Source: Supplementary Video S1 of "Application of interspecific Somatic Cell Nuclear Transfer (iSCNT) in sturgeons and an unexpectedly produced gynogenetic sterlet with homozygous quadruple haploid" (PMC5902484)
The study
The authors inject single fin cells of Russian sturgeon (Acipenser gueldenstaedtii, tetraploid) into the animal pole of non-enucleated, non-activated eggs of sterlet (Acipenser ruthenus, diploid). The eggs rest for 30 min in artificial coelomic fluid, are activated with water, and are kept at 15 °C. Development is compared with that of fertilized control embryos.

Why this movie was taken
It documents one living nuclear-transfer embryo ("NT-fish") at 5 days post activation. The supplement calls this the frontal view; Video S2 is a lateral view of the same fish. The file is matched to S1 by its caption and file order; the view cannot be confirmed from a label. It is a single panel in colour on a dark background, with no fluorescent marker, so colours are those of the specimen. The outer chorion layers were removed at 10 h, the inner layer at 5–6 days. No clock or scale bar is visible in the frames supplied; frame interval and playback speed are not stated.

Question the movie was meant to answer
What do the body and heart of this embryo look like at this stage, and what movement, if any, is seen?

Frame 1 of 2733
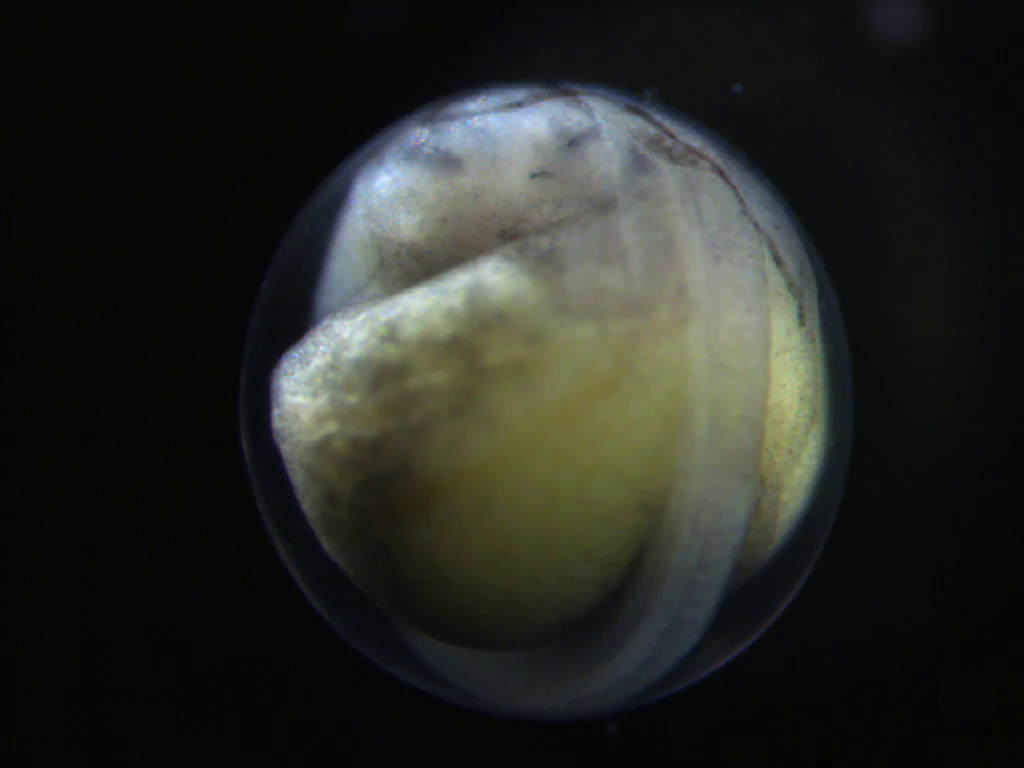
This nuclear-transfer embryo has built an elongated, segmented body by day 5, so the reconstructed egg got well past cleavage and gastrulation. It lies coiled inside its remaining clear envelope. The axial band curving around the yolk mass carries faint repeated blocks along its far stretch, which fit myotomes flanking the notochord and neural tube. The opaque, lightly pigmented mass separated from the yolk by a deep fold is probably the head. The translucent tissue beside that fold could be fin fold or the pericardial region, but a still frame cannot identify the heart.

In sturgeons, cleavage divides the whole egg, so yolk ends up inside large cells. In sterlet these yolk cells are extraembryonic: they do not build the gut, but the gut endoderm grows around them and digests them from about hatching (PMC11169612). The heart forms ventrally, between head and yolk, as a tube whose muscle cells pace themselves and normally drive blood from the venous to the arterial end. Trunk twitches come from myotomes, at first locally and later under spinal control.

The movie therefore tests whether working cardiac and skeletal muscle formed. Because the egg nucleus was left in place, form alone cannot show how much the donor genome contributed. The dark line along the outer margin may be pigment or blood; movement remains undetermined.

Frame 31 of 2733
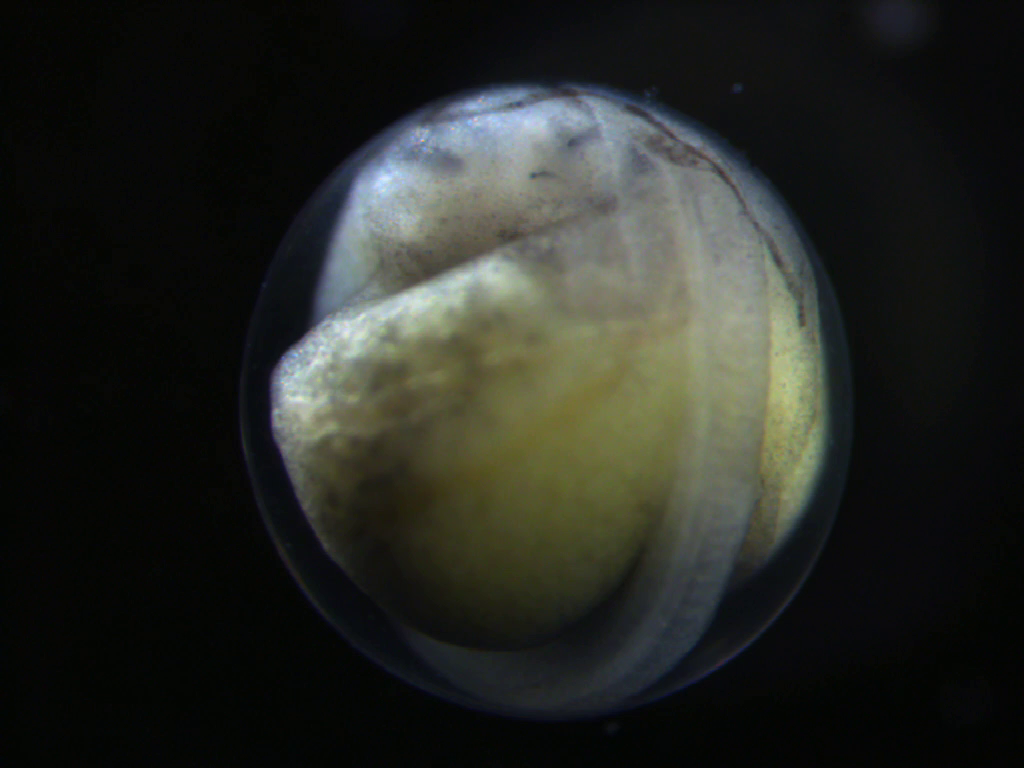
Neither heart nor trunk muscle can be judged over this interval, because these frames repeat a single still of the embryo. The coiled axis, the head-like mass, the fold against the yolk and the outline of the yolk cells all look the same, but that sameness says nothing about resting myotomes. A twitch or a beat could have passed without being recorded.

The translucent tissue between the fold, the yolk and the axial band remains a candidate for the pericardial region because it lies near the head-yolk boundary. It holds a faint, rounded outline against the yolk, which could be a chamber wall seen through the overlying tissue. The slight differences in its shading come from image compression and are no sign of a wall moving in and out. Cardiac function is still open, and so is the ability of the trunk to contract.

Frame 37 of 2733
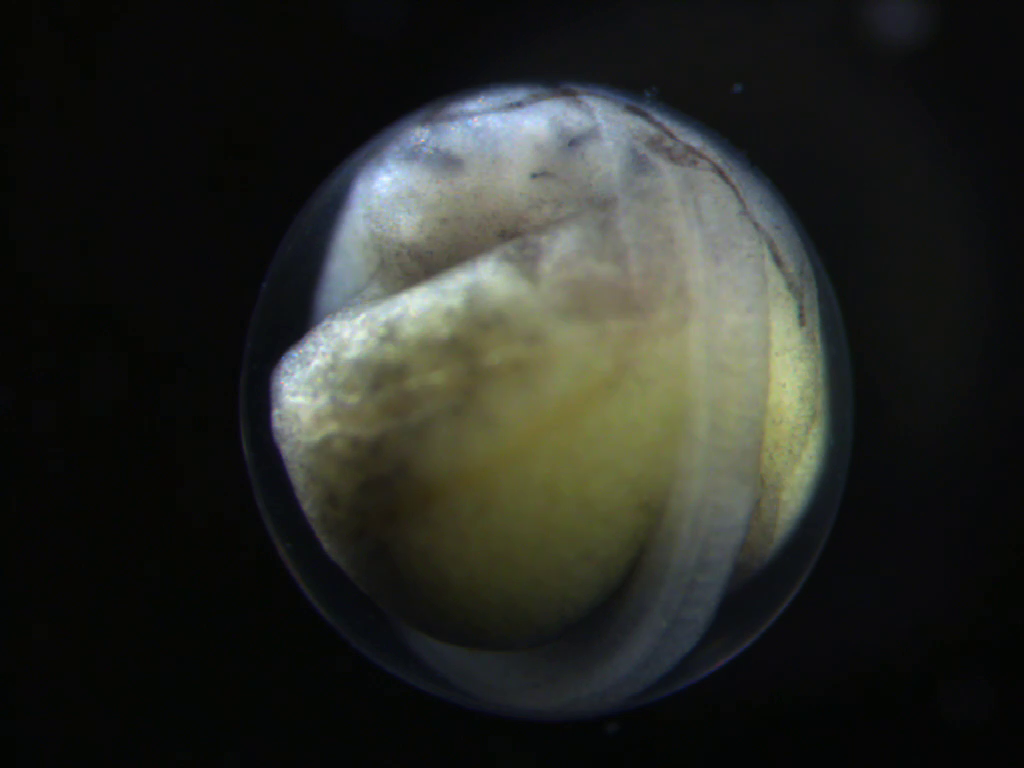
The heart is probably contracting here: the tissue between head and yolk changes shape while the trunk stays in place. At frame 31 it was a broad, nearly even grey area. In the next recorded view, present from frame 34 to 37, a pale arched border and a clearer space lie toward the head fold, with a darker, pinkish compartment gathered against the yolk. The change happens in one step, because each view is repeated over many frames, so how long the heart held this form is unknown. The myotomes, fold and yolk margin hold position, so neither a trunk bend nor whole-embryo drift explains it. This strengthens the earlier pericardial reading.

One plausible account is that part of the heart tube tightened and drew away from the pericardial wall, while the yolk-side part, where the venous end normally lies, filled. The pink tint could be blood with early haemoglobin, or simply thicker tissue. The direction of flow cannot be read. Return to the broad form, repeatedly, would show a beat; one change shows movement, not rhythm or effective pumping.

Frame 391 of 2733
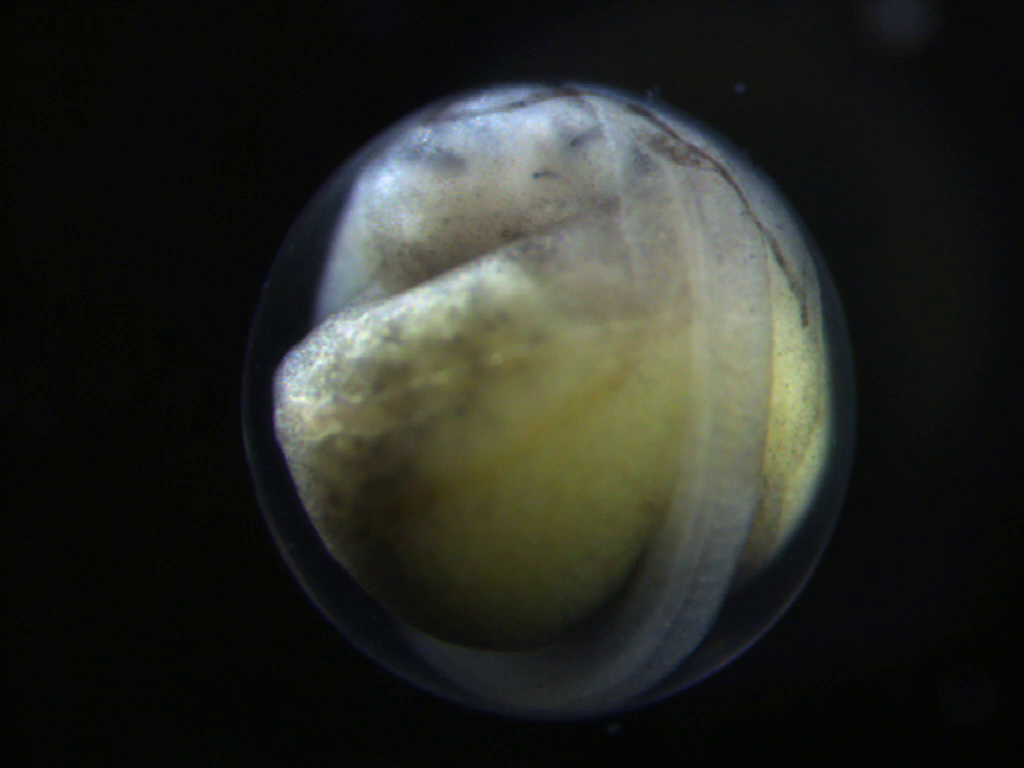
The embryo's heart is beating: the tissue between head and yolk passes back and forth between its two forms, as the previous note required, and it does so at even intervals. The arched border and pinkish yolk-side compartment of frame 37 are lost by 66 to 96, return at 136 to 161, pale at 166 to 196, return at 201 to 261, pale again and return at 301 to 326. They fade once more, and a faint band is reappearing against the yolk by 391. The same compartment reappearing in the same place fits a chamber that fills and empties, probably with blood, although wall thickening could also alter its tint.

The apparent cycle lasts close to 90 frames. Each view is repeated for about 33 frames, so a true beat faster than this could be hidden between views, and the rate in beats per minute is unknown. The evenness itself points to a steady pacemaker, which embryonic heart muscle generally has before innervation.

The myotomes show no bend, only a slight shift shared by embryo and envelope, so trunk movement is not driving these changes. Flow direction and effective circulation remain unproven.

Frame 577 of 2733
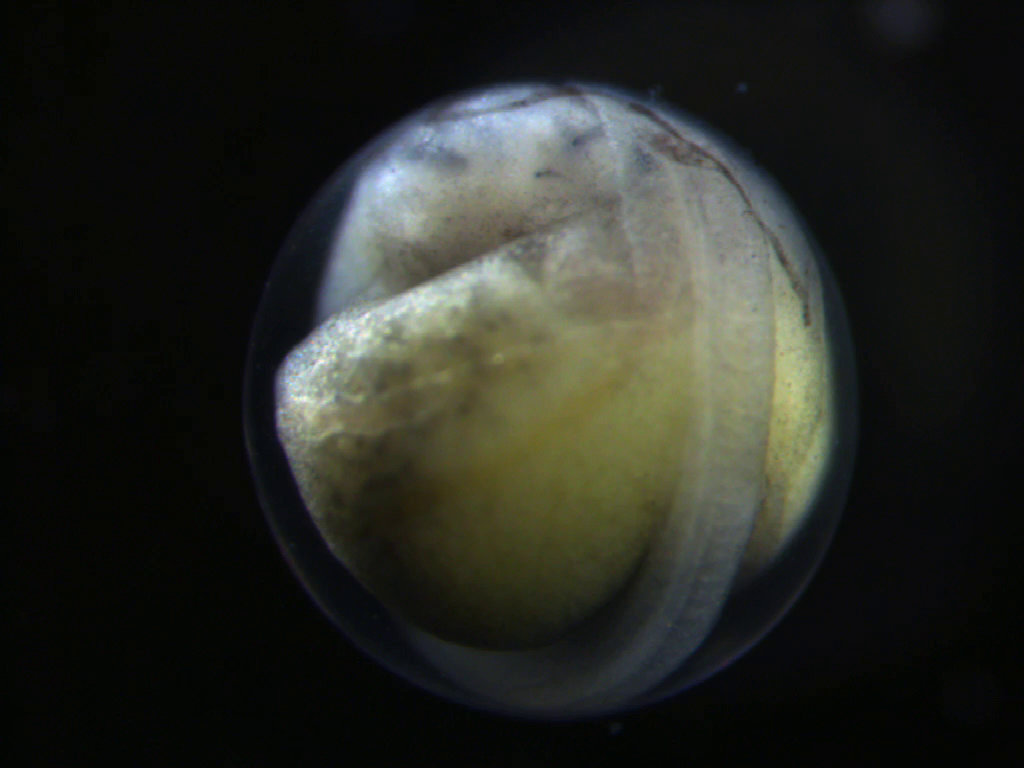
The heart keeps cycling, so its muscle is doing more than twitching once: it contracts, relaxes and returns to the same shape at the same pace as before. The arched, pinkish compartment stands out at frames 422 and 577, is clear though somewhat weaker at 484 and 515, and gives way to an even grey area at 453 and 546. The filled phases are therefore evenly spaced, with only the sampled moment within each differing. At 577 the compartment again has the pale curved border and yolk-side filling seen at frame 37, with no obvious swelling or collapse of the chamber over this stretch.

Such recovery implies cardiomyocytes with working contractile fibres that are switched on and off, in embryonic hearts generally by pulses of calcium spreading from cell to cell. The head fold and yolk margin barely move beside the chamber, probably because fluid in the pericardial cavity gives the wall room to move. The trunk myotomes still show no bend. Pumping remains unproven, since no blood cells can be followed leaving the chamber.

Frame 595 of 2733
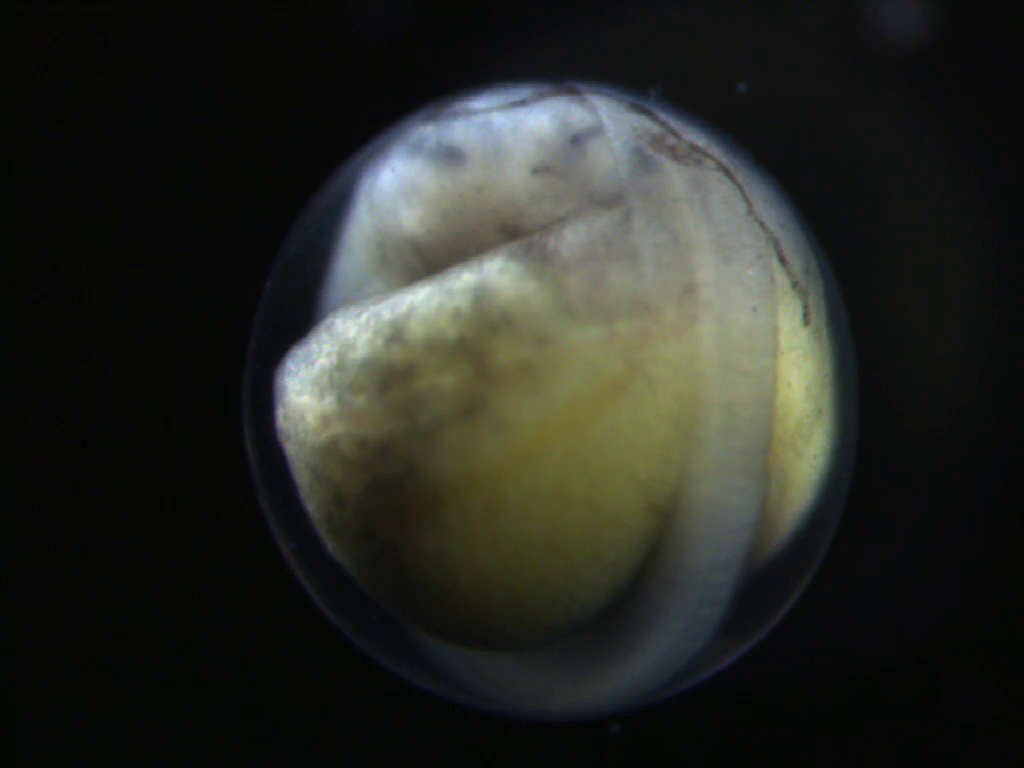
The heart chamber has probably emptied or thinned again, on schedule with its rhythm, while the trunk shows no bend of its own. At frame 577 the yolk-side compartment was a broad pinkish patch below a pale arch; in the very next view, by 595, the tint has largely gone and the area is nearly even grey. The focus also changed, softening the pigment specks on the head and the grainy yolk surface. Refocusing could account for the weaker arch, but the loss of tint falls where the steady cycle so far would place it, so blood leaving the chamber is a likely explanation, though a thinner wall is possible.

The new focal plane blurs the segmented trunk as well. The fine, regular blocks along the axial band's outer side, which were plain up to 577, are now fainter. Those earlier blocks still make the case for myotomes. The slight displacement of head and axial band, in different directions, comes with the refocusing and does not look like a muscle bend, so whether this muscle can contract remains untested.

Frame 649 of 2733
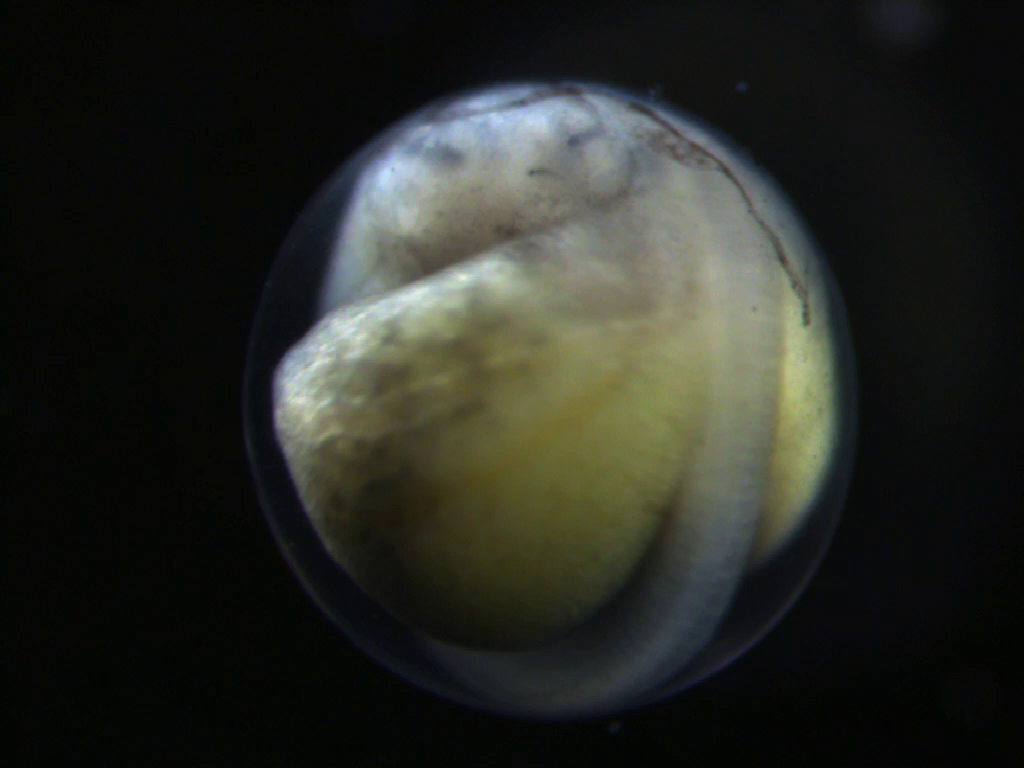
The heart is refilling here, and the trunk muscle gives no evidence of a contraction. By 631 the pinkish yolk-side compartment is partly back beneath a soft arch. A partial tint is what the steady rhythm predicts for this moment, so this is probably the next filling, and the emptying inferred at 595 stands. The tint does not change from 631 to 649 because the same view is repeated, so the chamber need not have held still.

The axial band near the heart lies slightly further outward than before the focus changed, but the head has shifted by a similar amount in another direction, and both moved when the image first blurred at 595. Structures at different depths displaced differently by refocusing explain this better than myotomes pulling on one side. The envelope, the dark line and a small speck beside the band stay put; the last two may lie on the envelope.

A pale edge crossing from head to heart has blurred out, possibly tail or fin fold. A rounded outgrowth on the head beside the fold is clearer, perhaps a developing sense organ.

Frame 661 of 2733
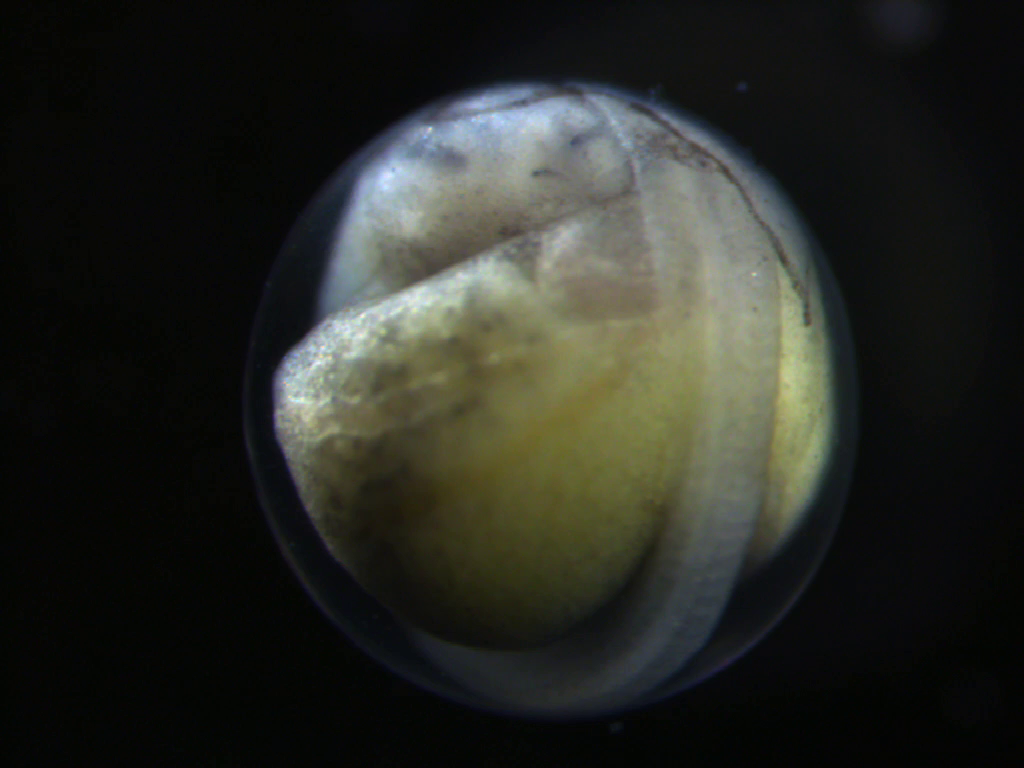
The heart chamber fills, and the embryo's tail probably lies across it, with its thin fin fold covering part of the chamber. Between 649 and 661, a single step from one recorded view to the next, the yolk-side compartment goes from a partial tint to a strong pink beneath a bright arch. Sharper focus adds to the contrast, but the rise in tint continues the steady cycle, so blood entering the chamber is the likely cause.

At 661 the pale edge running from head to heart is visible again, bounding a translucent sheet continuous with the axial band and cutting off the pinkish compartment sharply. The pigment on the head and the grain of the yolk sharpened too, so this edge had blurred out and the tail need not have moved.

In sturgeons the growing tail reaches the heart and then the head before hatching, so this overlap suggests late embryonic form, though the view makes staging uncertain. The myotomes give no sign of contraction.

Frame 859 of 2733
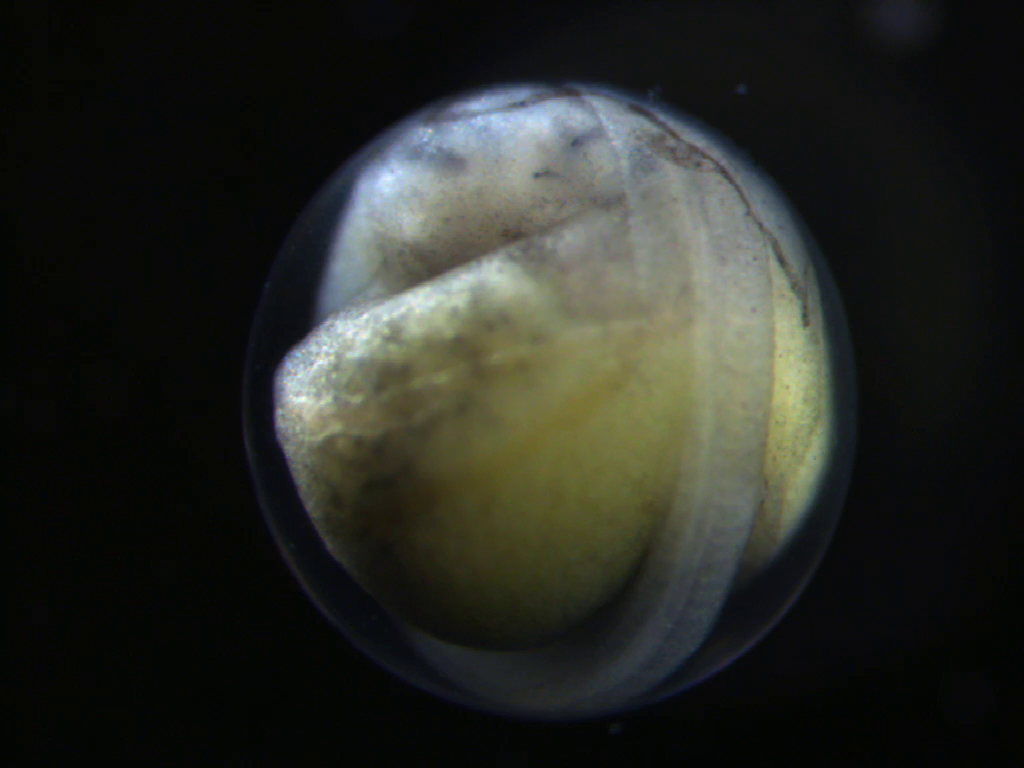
The heart is still cycling, and the case for a beat is now stronger because the tissue above it serves as a control. The pinkish yolk-side compartment and its pale arch are distinct at 661, 760 and 826, weaker at 727, and largely lost in even grey at 694, 793 and 859. The fin-fold edge across the chamber and the head pigment stay visible throughout, so neither refocusing nor uncovering explains the alternation. Rhythmic contraction that shifts blood or thickens the wall is the likely cause. The filled phases keep the same even spacing as before, which argues for a regular pacemaker, although a faster true beat could be hidden between views, and no outflow can be followed.

The tail lies a little closer to the heart at the end of this stretch than at 661. That change comes gradually as the focus settles after its disturbance, and the head shifts the other way over the same views. From 826 to 859 tail, head and envelope share the same very small drift. No myotome contraction is needed to explain it. The band's internal stripe, probably notochord or neural tube, also becomes clearer through focus.

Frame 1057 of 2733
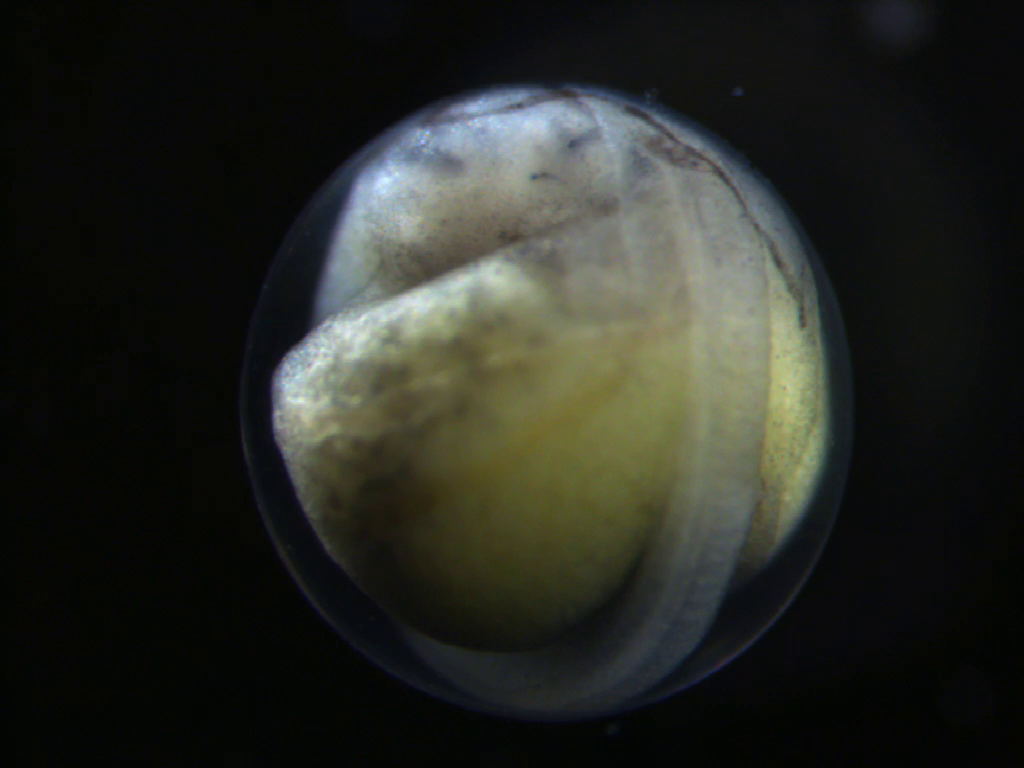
The heart keeps contracting and relaxing with no sign of failing, and its rhythm stays even. Its yolk-side compartment is pale at frame 859, partly formed at 892, and pinkish beneath a sharp arch at 925. It pales again at 958, regains its tint at 991 and 1024, then loses most of it by 1057. The full form is similar each time, so the muscle still relaxes enough to let the chamber recover.

At 1057 a faint rounded outline remains although the pink has faded. This favours blood leaving a chamber that keeps some of its shape, but wall thickness and the blurrier overlying tail could also contribute. A warm tint along the yolk margin beside the tail persists when the chamber pales. It may be blood in a venous inlet, though no moving cells confirm this.

The trunk makes no independent bend: tail, head and envelope share a slight drift, so myotome activity remains unsupported.

